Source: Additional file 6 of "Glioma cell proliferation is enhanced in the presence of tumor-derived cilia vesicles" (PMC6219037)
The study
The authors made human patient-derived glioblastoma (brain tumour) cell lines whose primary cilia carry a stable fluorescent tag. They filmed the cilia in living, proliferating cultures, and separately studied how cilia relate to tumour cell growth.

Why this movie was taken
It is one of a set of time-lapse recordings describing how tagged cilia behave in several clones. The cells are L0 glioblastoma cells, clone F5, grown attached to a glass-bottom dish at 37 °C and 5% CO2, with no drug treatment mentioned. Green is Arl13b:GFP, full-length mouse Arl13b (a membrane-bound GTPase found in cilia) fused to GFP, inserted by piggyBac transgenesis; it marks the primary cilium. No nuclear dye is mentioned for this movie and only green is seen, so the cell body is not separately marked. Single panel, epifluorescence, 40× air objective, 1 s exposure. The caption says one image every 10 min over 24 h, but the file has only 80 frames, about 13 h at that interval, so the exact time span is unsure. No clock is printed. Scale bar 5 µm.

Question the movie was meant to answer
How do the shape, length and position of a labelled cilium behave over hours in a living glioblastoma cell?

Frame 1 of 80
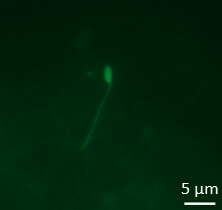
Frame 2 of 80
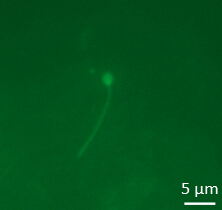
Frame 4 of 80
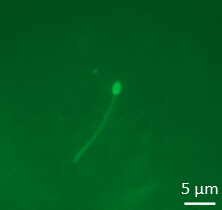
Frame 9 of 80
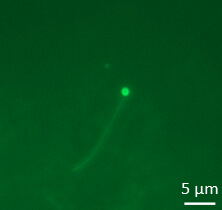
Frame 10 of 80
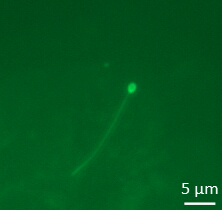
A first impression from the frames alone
The bulb comes off when the two ends of the cilium are farthest apart, and bulb and shaft then spring apart, suggesting tension-driven scission of an anchored tip. Seen: the base-to-bulb distance grows from roughly 12-13 µm to about 17 µm by frame 14, as base and bulb move in different directions. When the bulb detaches (frames 15-16), the shaft end pulls back about 5 µm. The bulb shifts 1-2 µm the other way, while the base and small spot move little. The bulb then stays within a few micrometres for about 2 h. The notes cover shedding and recoil, but not the rising span beforehand or the opposite displacements. Established: membrane tubes pulled from an anchored point store tension and recoil when cut. Inference: the bulb may have stuck to the dish or a cell surface while the host cell pulled the base away, drawing out membrane until the neck broke. Shedding would then be triggered mechanically rather than by bulb size or a ciliary programme. One event cannot establish this.

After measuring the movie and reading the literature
Cilium tip comes off after its ends separate
In one brain-tumour cell, a cilium lengthened by about a third as its base moved away from its swollen tip, then lost the tip and became a third shorter within ten minutes; only one of four other shedding events that could be judged showed the full pattern, and no force was measured.

Tension was never measured, anchoring has only an indirect sign, and the one test that could be run across movies came out mixed: a large rise in span before release, then retraction, in 2 of 5 scorable events (this movie and MOESM10).

In this cilium the distance from base to tip bulb grew from 13.1 to 17.9-18.0 µm over fourteen frames. A clock in Fig. 3b steps by 10 min, so this took a little over two hours. Most of the gain was the base moving away, probably with its cell; the bulb moved mainly sideways.

Between frames 15 and 16 the bulb came off and the shaft shortened from 18.2 to 12.3 µm while the base moved 0.5 µm. The shorter shaft was 1.36 times brighter per length and the bulb signal unchanged, so most label stayed on it. That suggests shortening rather than loss of a segment, though the raw brightness was within the range of earlier frames. Ten-minute sampling cannot tell spring-back from slower retraction.

Bulb recoil is not established: its 1.8 µm step is no larger than its later wandering. It did stay confined near the small spot, far below the spread I calculate for a free sphere, so it was probably stuck, tethered or in a viscous coat. No glowing tether is visible.

Elsewhere, MOESM10 is a larger version, its span reaching 21 µm. MOESM9 is mixed: its span rose, fell for over an hour, then the tip left a bent shaft that shortened moderately. MOESM7, the same clone, shows no net rise and no shortening. MOESM5, judged by eye, released its tip from an arched cilium well past its longest. MOESM13 could not be scored. Four further movies captioned as showing release were not opened.

Also against tension here: the shaft was curved before release, the span had levelled off, and the bulb had become round about 70 min earlier, as in MOESM9. That suits a neck prepared locally. The regrown, bulb-free cilium reached a greater span without shedding.

The paper reports the shedding, and extension then retraction for file 10, and favours actin. The nearest result, PIP2-induced fission, also leaves a shortened cilium, so shortening does not prove tension. Friction-driven scission offers the physics, but bare tubes did not break when pulled.

Verdict: span rise and shaft shortening are real in this cilium; bulb recoil is not shown; a mechanical contribution is plausible here and in MOESM10, untested, and not a rule.

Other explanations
1) Local scission (actin/PIP2 ectocytosis) followed by shortening, the long span being incidental: about 45%. For: bulb rounds before release here and in MOESM9 (round from f60, released f69); release without a span rise in MOESM7 and MOESM5; PIP2-induced fission leaves shortened cilia (PMC8789910). Against: does not explain bulb confinement or the MOESM10 course. Untested: no actin or PIP2 marker.
2) Growth of an Arl13b-overexpressing cilium with a tip that detaches at an arbitrary time: about 10%. For: shaft label relative to bulb rises during lengthening; the paper says Arl13b excess lengthens cilia. Against: most of the gain is base movement.
3) Projection, the cilium tilting into and out of the plane: about 5%. For: focus varies (f12-13); brightening with shortening is also what tilt gives. Against: steady bulb signal over f14-18, a clear gap, both shaft ends sharp in f16-18.
4) A dim tether persists after f16. No fluorescent link is seen, but a thin one is not excluded; compatible with any of the above and would explain confinement.
Shares are judgement, not fits.

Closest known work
Nearest: PMC8789910 (opened in passages). PIP2 synthesis in NIH3T3 cilia causes swelling and tip vesicle release, those cilia shortening by 44.5% on average, needing ciliary actin. Same: swelling, vesicle, shorter cilium. Differs: biochemical trigger; no base-to-tip span or anchoring in the passages returned.
PMC6219037 (opened; source): the same event, and file 10 described as extension, release, retraction; no mechanics.
PMC6699714 (opened in passages): whole-cilium shedding, mentions tip decapitation; no pulling mechanism in those passages.
PMC5576516 (opened in passages): friction-driven scission of protein-coated tubes on elongation. Same physical idea, other membranes; bare tubes did not break, which weakens 'elongation breaks the neck'.
PMC3541542 (opened in passages; commentary): long-lasting cilium-cilium adhesion; no breakage described.
PMC11724091, PMC12491826, PMC7105448: abstracts only.
Left as new: measured span rise mainly from base movement, retained label on the shortened shaft, and confinement of the shed bulb, all in one cilium. None of seven searches showed a ciliary tip pulled off by its own cell; the search covers open papers' titles and abstracts only.

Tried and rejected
Automatic skeleton lengths ran into bulb and background; replaced by anchored ridge paths with half-maximum ends. A curvature landmark to test whether only the distal shaft shortened gave no stable peak. A dim zone 8-13 µm from the base in f14-15 is not used, because background is uneven. Lengths for f31-80 have outliers; only the span also read by eye is used. Some base fits in MOESM10 (f17) and MOESM7 (f2) are visibly off the trend; no claim rests on them. Bulb step as proof of elastic recoil: rejected. Label retention as a repeatable test: not shown in MOESM10 and within focus noise in MOESM9.

